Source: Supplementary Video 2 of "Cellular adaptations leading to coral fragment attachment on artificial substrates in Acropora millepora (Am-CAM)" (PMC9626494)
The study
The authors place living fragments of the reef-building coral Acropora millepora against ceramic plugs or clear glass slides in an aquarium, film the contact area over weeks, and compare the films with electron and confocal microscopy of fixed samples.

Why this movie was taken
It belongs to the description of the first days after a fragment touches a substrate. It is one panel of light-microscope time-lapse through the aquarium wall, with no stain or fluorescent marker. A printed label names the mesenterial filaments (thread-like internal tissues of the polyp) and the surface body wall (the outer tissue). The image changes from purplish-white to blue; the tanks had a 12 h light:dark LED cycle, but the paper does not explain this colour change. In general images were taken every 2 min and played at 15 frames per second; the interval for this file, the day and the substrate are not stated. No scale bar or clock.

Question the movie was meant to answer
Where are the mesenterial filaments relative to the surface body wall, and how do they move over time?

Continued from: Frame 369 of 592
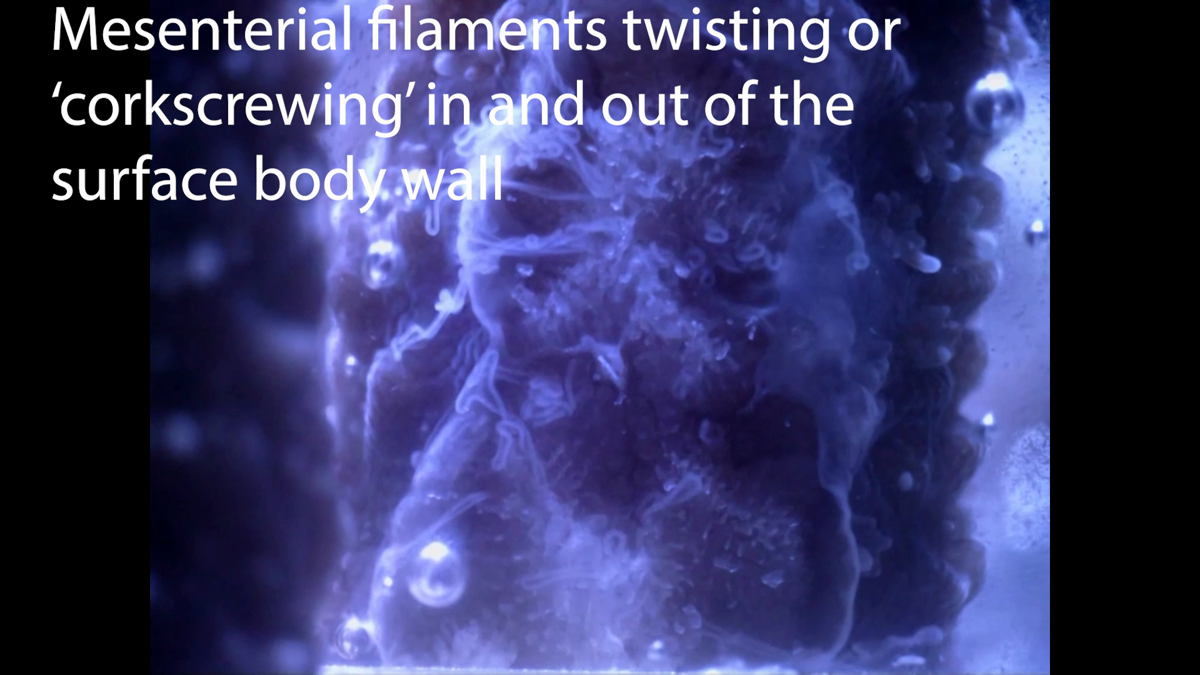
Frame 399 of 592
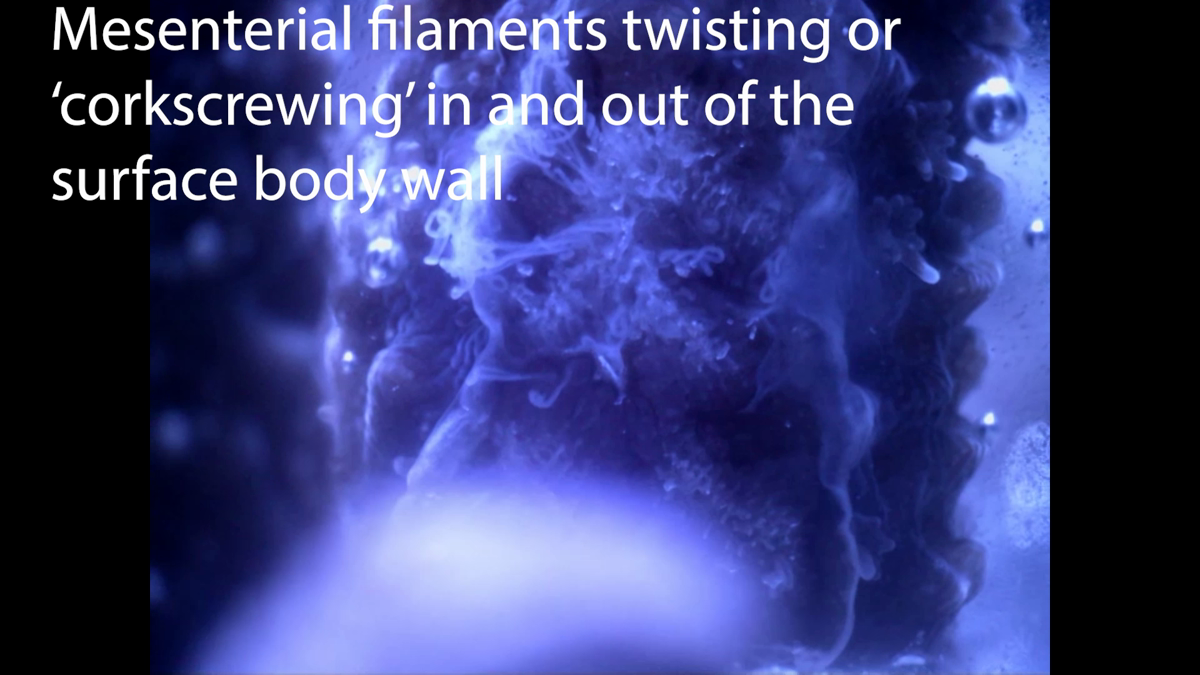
A lower-middle filament makes a complete sortie here, within about 40 minutes if images were 2 min apart. From short strands at the edge of the lower spiny patch, paired strands shoot across bare body wall by frame 374, fold into loops by frame 379, send out a hooked, closed-ended fold by frame 389, and are gone by frame 399. The site stays clear of the foreground object, so the loss is real. Extension is quicker than recovery, and the folds stay rooted in one spot, which fits slack released and then hauled in by one mesentery. The exit could be a nearby mouth as easily as a wall opening.

On the shaded flank, the kinked cord recoils by frame 379, sends loops down again by frame 389, then bunches into a tuft, while the strands from the upper spiny patch remain taut. At the lower ridge junction, the hanging loops clear by frame 384, and a thin, hooked strand then runs inward over the wall, consistent with a filament lying across the ridge. Fresh coils emerge farther toward the polyp-lined flank by frame 399.

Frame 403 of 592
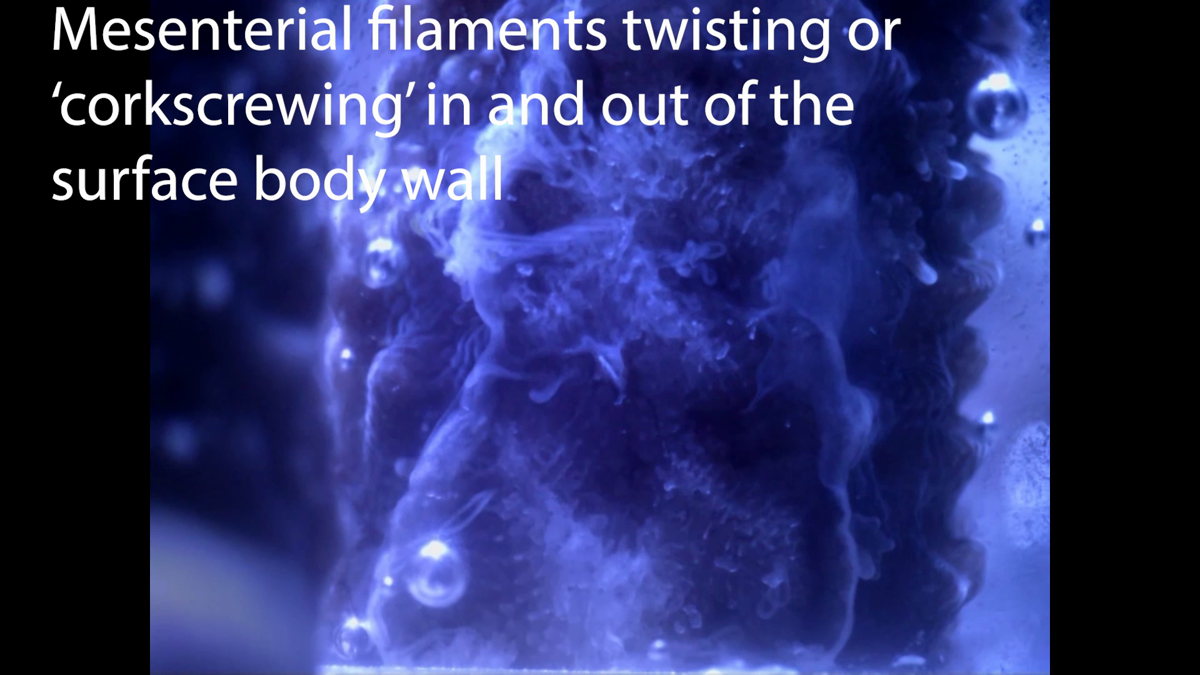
The filament near the base is still out after its brief concealment. It had already been visible there since about frame 357, running inward from the shaded-flank ridge over the lower wall; as the foreground object moves off, it shows again as fine strands that gather into a shorter, closed-ended hairpin by frames 402–403. This is again a fold being drawn in slightly rather than a free tip.

At the lower ridge junction, the hooked strand loses its curl and shortens to a blunt stub, probably as its mesentery hauls in slack. The upper shaded-flank tuft opens its rounded curls into narrower, drawn-out loops, while the strands from the upper spiny patch stay stretched to the same spot. The neighbouring mid-wall coil opens into a clearer loop. These small, differing changes, within about 5 minutes if images were 2 min apart, fit local control. The exit points remain unresolved.

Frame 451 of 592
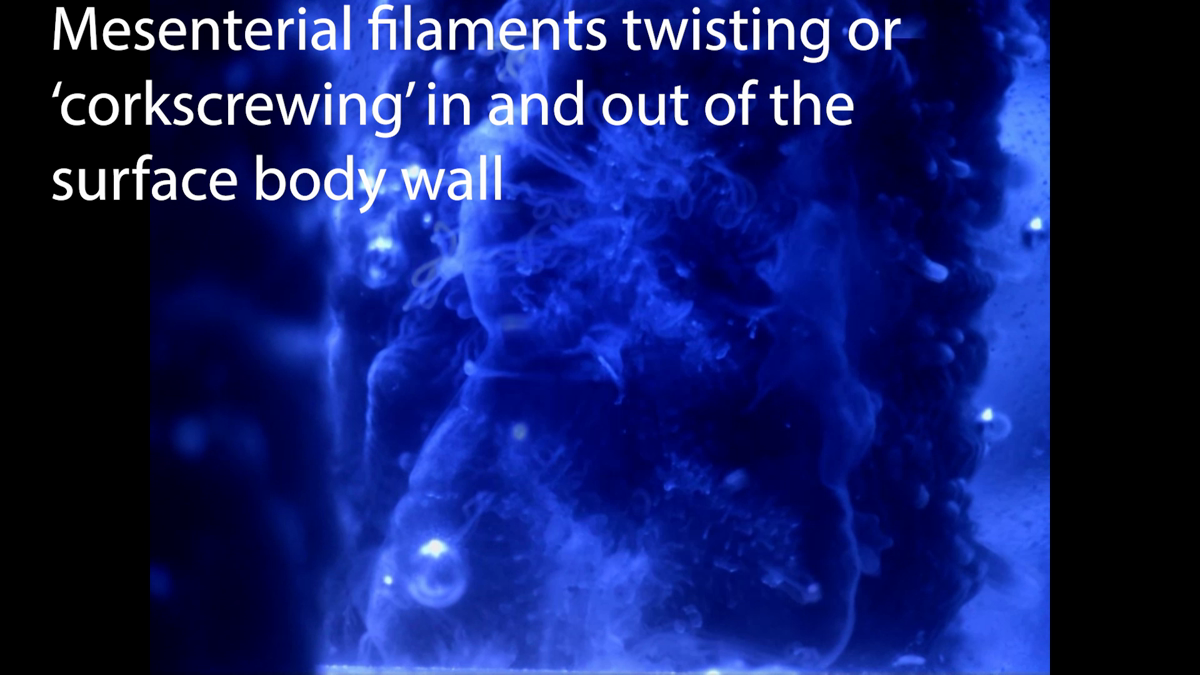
The filament at the lower ridge junction appears to lie across the ridge. Its stub pushes outward by frame 419 and opens into closed loops by frame 427. These tighten to a ring, then to a small knob by frame 451, while a nearly straight strand runs inward to the spike. Slack was probably taken up from the inner side, the side from which the earlier cord had been fed.

The upper shaded-flank tuft keeps cycling: it bunches by frame 419, twists into a short club by frame 435, hangs as a long, ring-ended strand by frame 443, then fans outward as several hairpins. By frame 451 the strands feeding it from the upper spiny patch look looser, so their tension is not permanent, though they still meet at the same spot.

Near the base, the inward hairpin shortens in steps to a stub. Toward the polyp-lined flank, a looping filament appears by frame 407, spreads widely by frame 435 and has mostly gone by frame 443, another local sortie. Reach and recoil persist as the lighting shifts, without synchronous withdrawal.

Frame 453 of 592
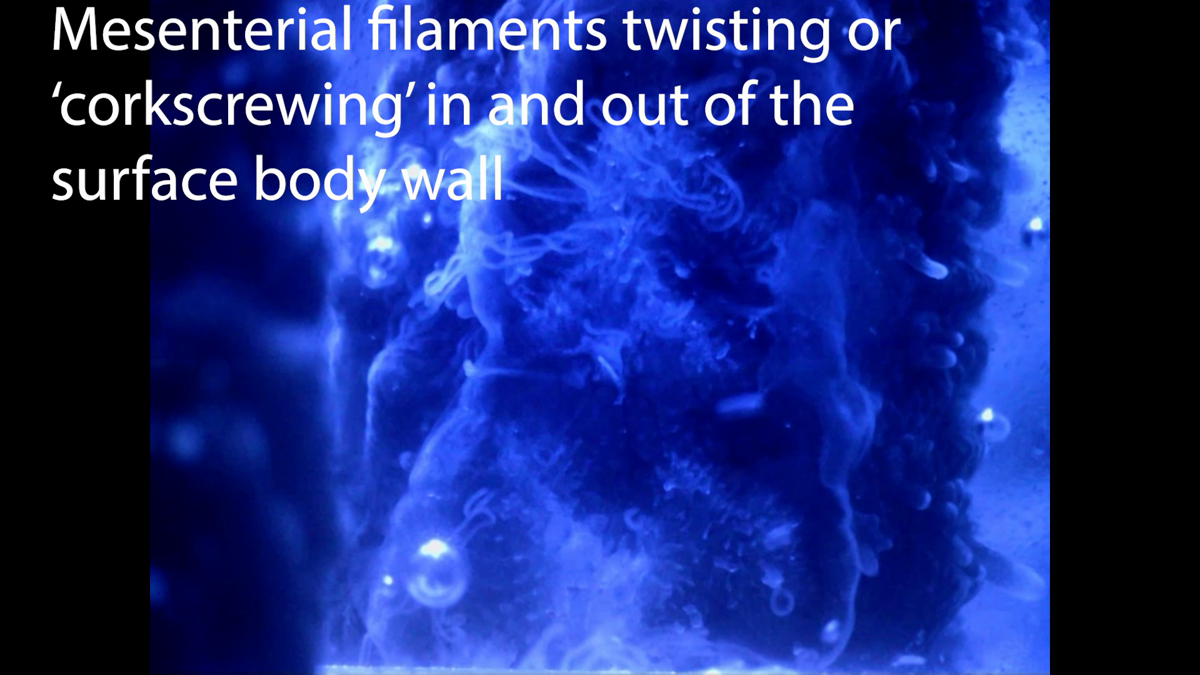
The filaments make only small, local adjustments here, within about 3 minutes if images were 2 min apart. The shaded-flank tuft draws its spread hairpins into a narrower cluster of closed loops close to the ridge, while on the inner side the strands leading to the same spot now lie in loose, wavy folds. The tuft therefore does not need taut strands behind it to stay out; slack is probably shared across the crossing. Higher on the wall, the wavy coils draw out into smoother, side-by-side curved strands, the opposite change.

Near the base, the inward stub opens into a short pair of curled ends, so its stepwise shortening has paused or reversed. A small closed ring becomes visible on the lower wall toward the polyp-lined flank, possibly a newly protruded fold, although the brighter light could also reveal one already there. The strand at the lower ridge junction barely changes.

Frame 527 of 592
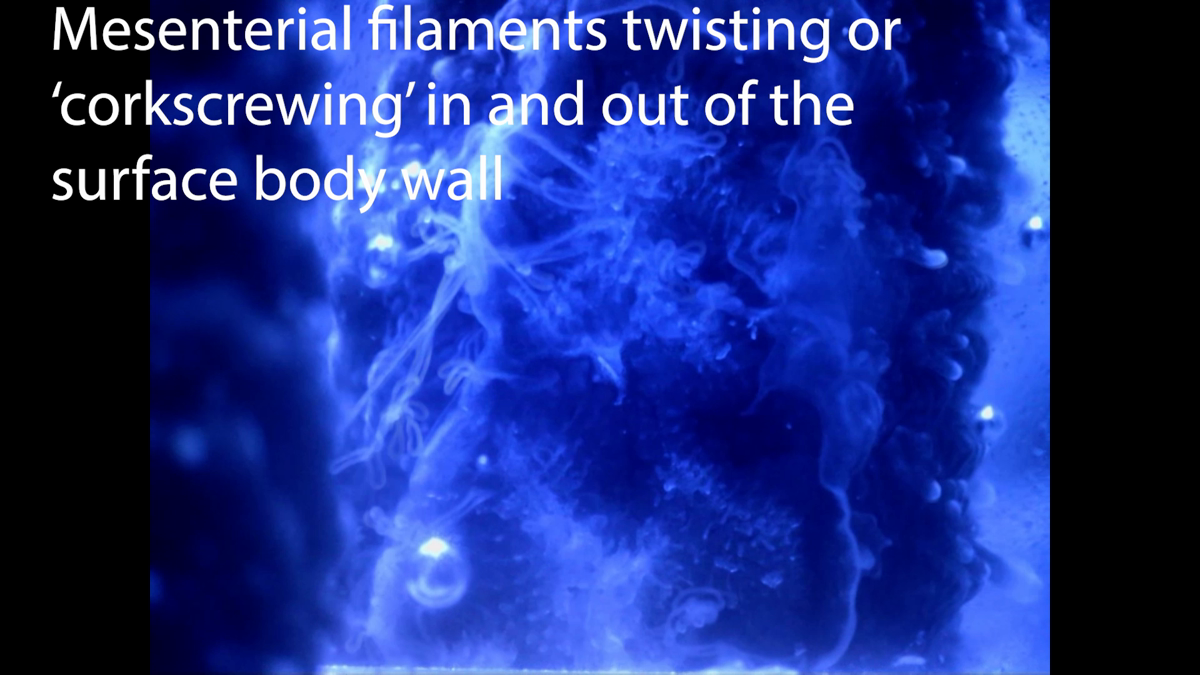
The shaded-flank filaments shift from repeated recoil to a longer outward reach. Their clustered loops stretch toward the margin by frame 465 and still reach out in most later views, with partial shortening around frame 502. By frame 527 they form a long bundle with loops piled at its far end, while fresh curls crowd the ridge. Slack is probably being paid out faster than it is hauled in; filaments there could be exploring or digesting a surface, but contact with one is not resolved. Closed-ended folds also hang inward from the same spot at frame 465 and are gone by frame 478, so filaments there can spill to either side.

At the lower junction, the knob thickens into a hook and then several outward loops, reversing its earlier tightening. In the lower middle, a hairpin crosses bare wall at frame 465, coils by frame 478 and is gone by frame 502, repeating the earlier brief sortie. Long hairpins emerge high on the polyp-lined flank at frame 515 and loosen into loops, so control still looks local.

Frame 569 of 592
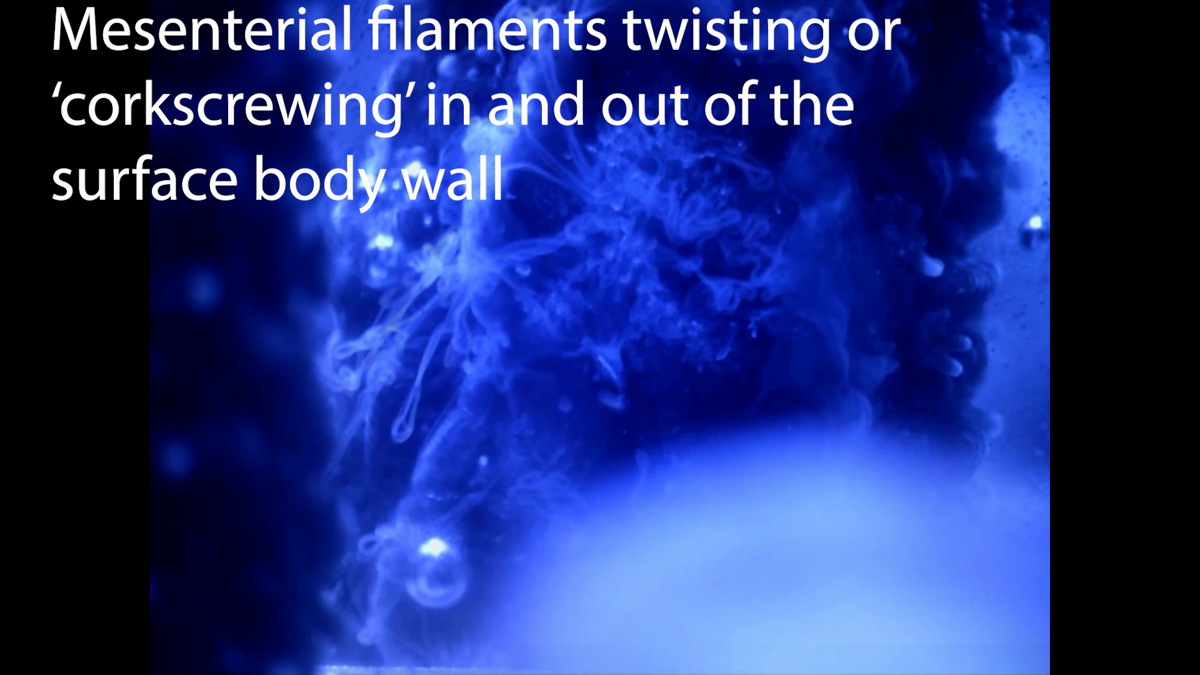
The shaded-flank filaments keep reaching outward but have not given up recoil, so the shift I described was not lasting. Their bundle draws into long, nearly straight strands by frame 534, collapses into crowded loops by frame 541 and stretches again by frames 548–555. By frame 569 it fans out as several closed-ended hairpins from the same ridge spot. Mesentery muscle is probably hauling in and releasing slack while the bundle stays out; no lasting hold on a surface is evident.

Near the base, a second group goes out: closed-ended loops project past the shaded-flank ridge by about frame 541, spread by frame 552 and are still out at frame 562.

In the lower middle, a hairpin again crosses bare wall by frame 541. It bunches by frame 548, then refolds into separate loops that remain out at frame 562, about as long so far as its last sortie; the foreground object then hides most of the site. The mid-wall filaments alternate between serpentine loops and straighter strands. Meanwhile, the loops high on the polyp-lined flank are lost, so filament exposure is still being redistributed locally. No opening is resolved.

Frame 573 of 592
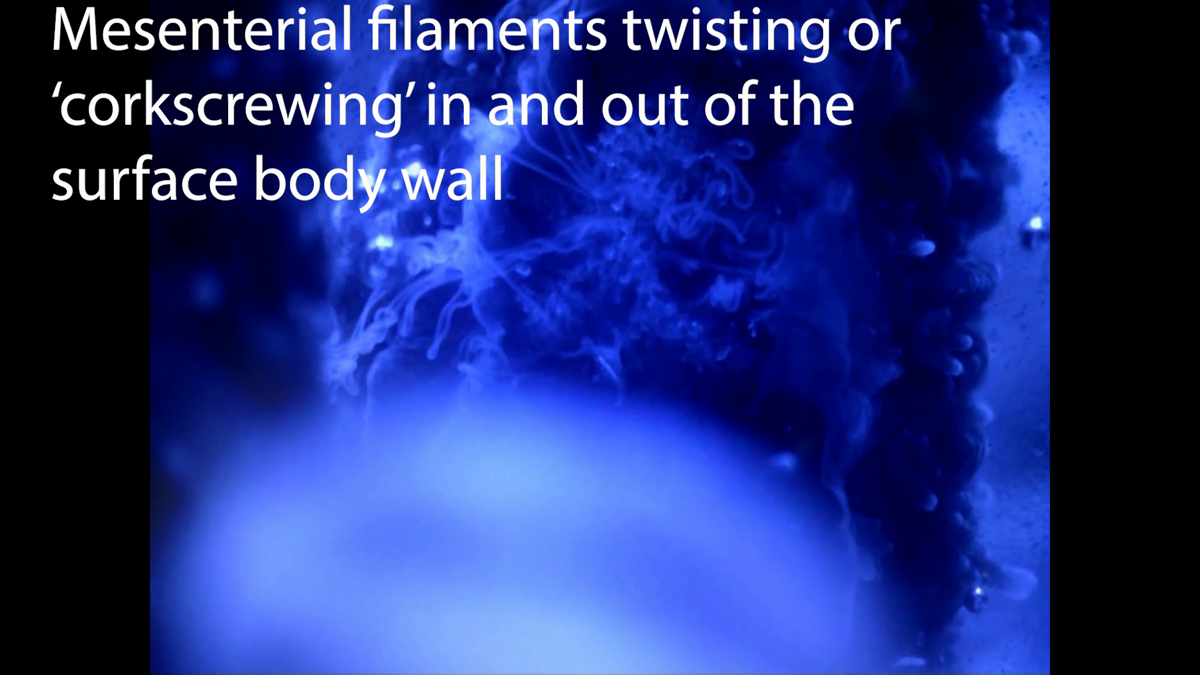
The shaded-flank filaments recoil partway, and different loops in the same bundle shorten in different ways. The longest closed-ended hairpin keeps most of its length through about frame 571, then draws up toward the ridge, leaving only short, hooked folds near its path by frame 573. Beside it, an outer strand that was fairly straight has wound into a rope-like twist but still reaches the margin. This probably reflects mesentery muscle hauling in slack, with twisting taking up length while the filament stays outside. All this takes about 5 minutes if images were 2 min apart; intermediate images are blends of neighbouring exposures, so the exact pace is uncertain. The strands still converge on the same ridge spot.

Mid-wall, a rounded hairpin opens out at the upper edge while the serpentine strands below thin out and a small, compact knot forms among them, so paying out and bunching again occur side by side. The foreground object hides the basal filaments, so their disappearance says nothing about withdrawal.

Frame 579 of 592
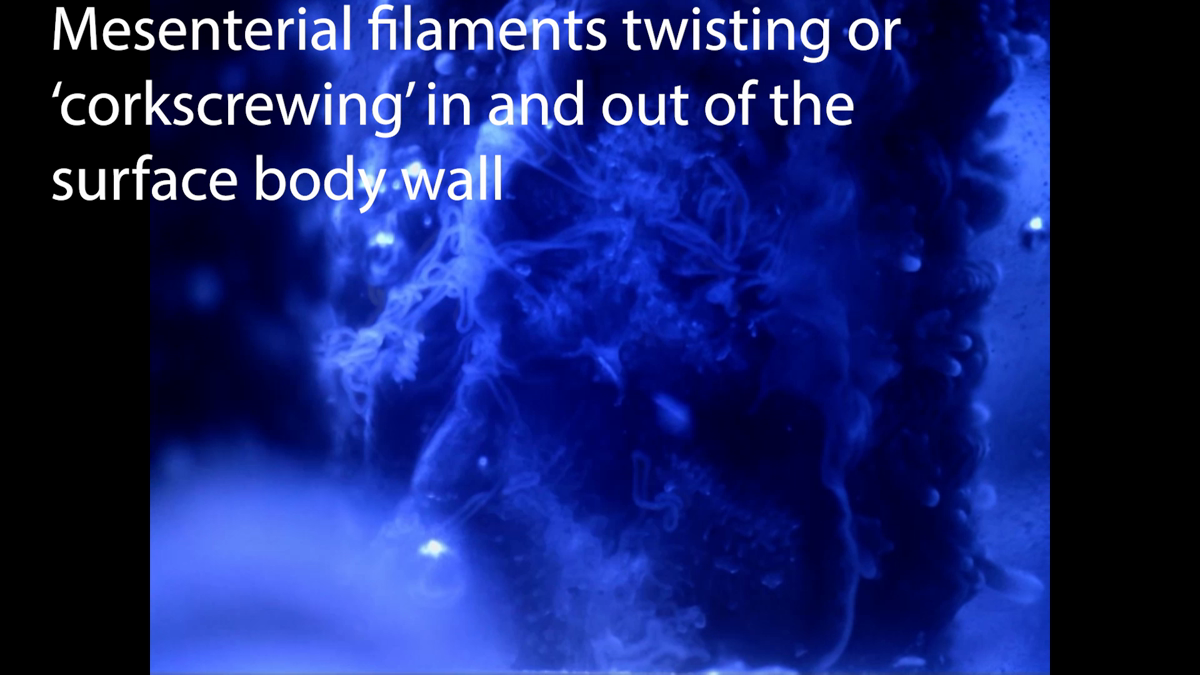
The lower-middle filament is still out, so this sortie has probably lasted beyond the earlier ones, although it could have withdrawn and returned unseen. As the foreground object clears, a narrow, closed-ended hairpin and a folded coil appear over the wall at frames 577–579. Its mesentery is probably holding slack outside rather than hauling it straight back. Fine strands are also uncovered near the base and along the lower shaded-flank ridge, so the filaments there had not all withdrawn.

The upper shaded-flank bundle draws into straighter, close-set strands by about frames 576–577, then crumples into short loops at its outer end by frame 579 while the strands behind stay extended. Bunching can therefore be confined to the far part, perhaps because that end is held or ciliary movement piles up slack, so it need not be recoil toward the ridge.

Mid-wall, the rounded hairpin winds into coils by frame 576, then gives way to straighter strands converging near the small knot by frame 579.

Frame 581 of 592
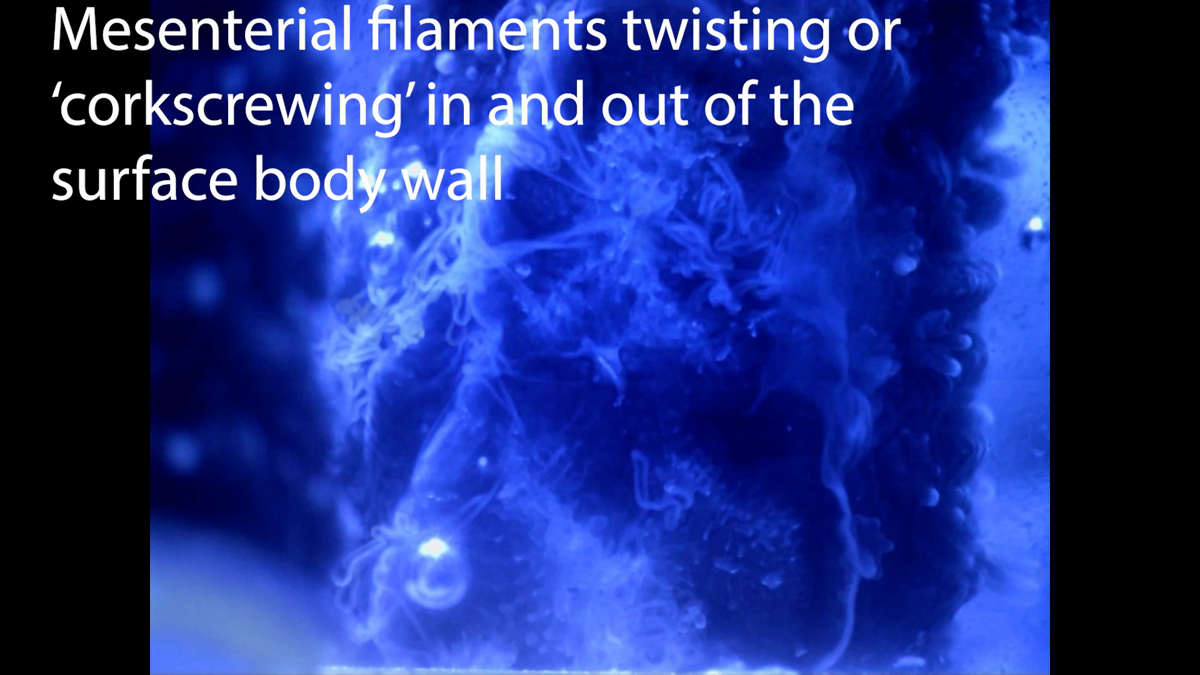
The filaments near the base are still reaching outward past the shaded-flank ridge, forming a second outward group well below the upper bundle. They were already out before the foreground object covered them, and as it moves off several closed-ended folds reappear, so this group has probably been held out as the upper one has. The longest hairpin points outward at frame 580 and hangs closer to the ridge by frame 581, perhaps because its mesentery has taken up a little slack or the fold has swung. Earlier basal filaments ran inward over the wall, so filaments here, as at the upper ridge spot, can spill to either side.

In the upper bundle, the far end stays piled into short loops, while the strands behind it become wavier. Slack is probably now spreading back along the bundle rather than staying only at its tip. Mid-wall, some of the straighter strands fold again into loops. The lower-middle hairpin and coil barely change, fitting a filament held out. No opening or attachment to a surface is resolved.

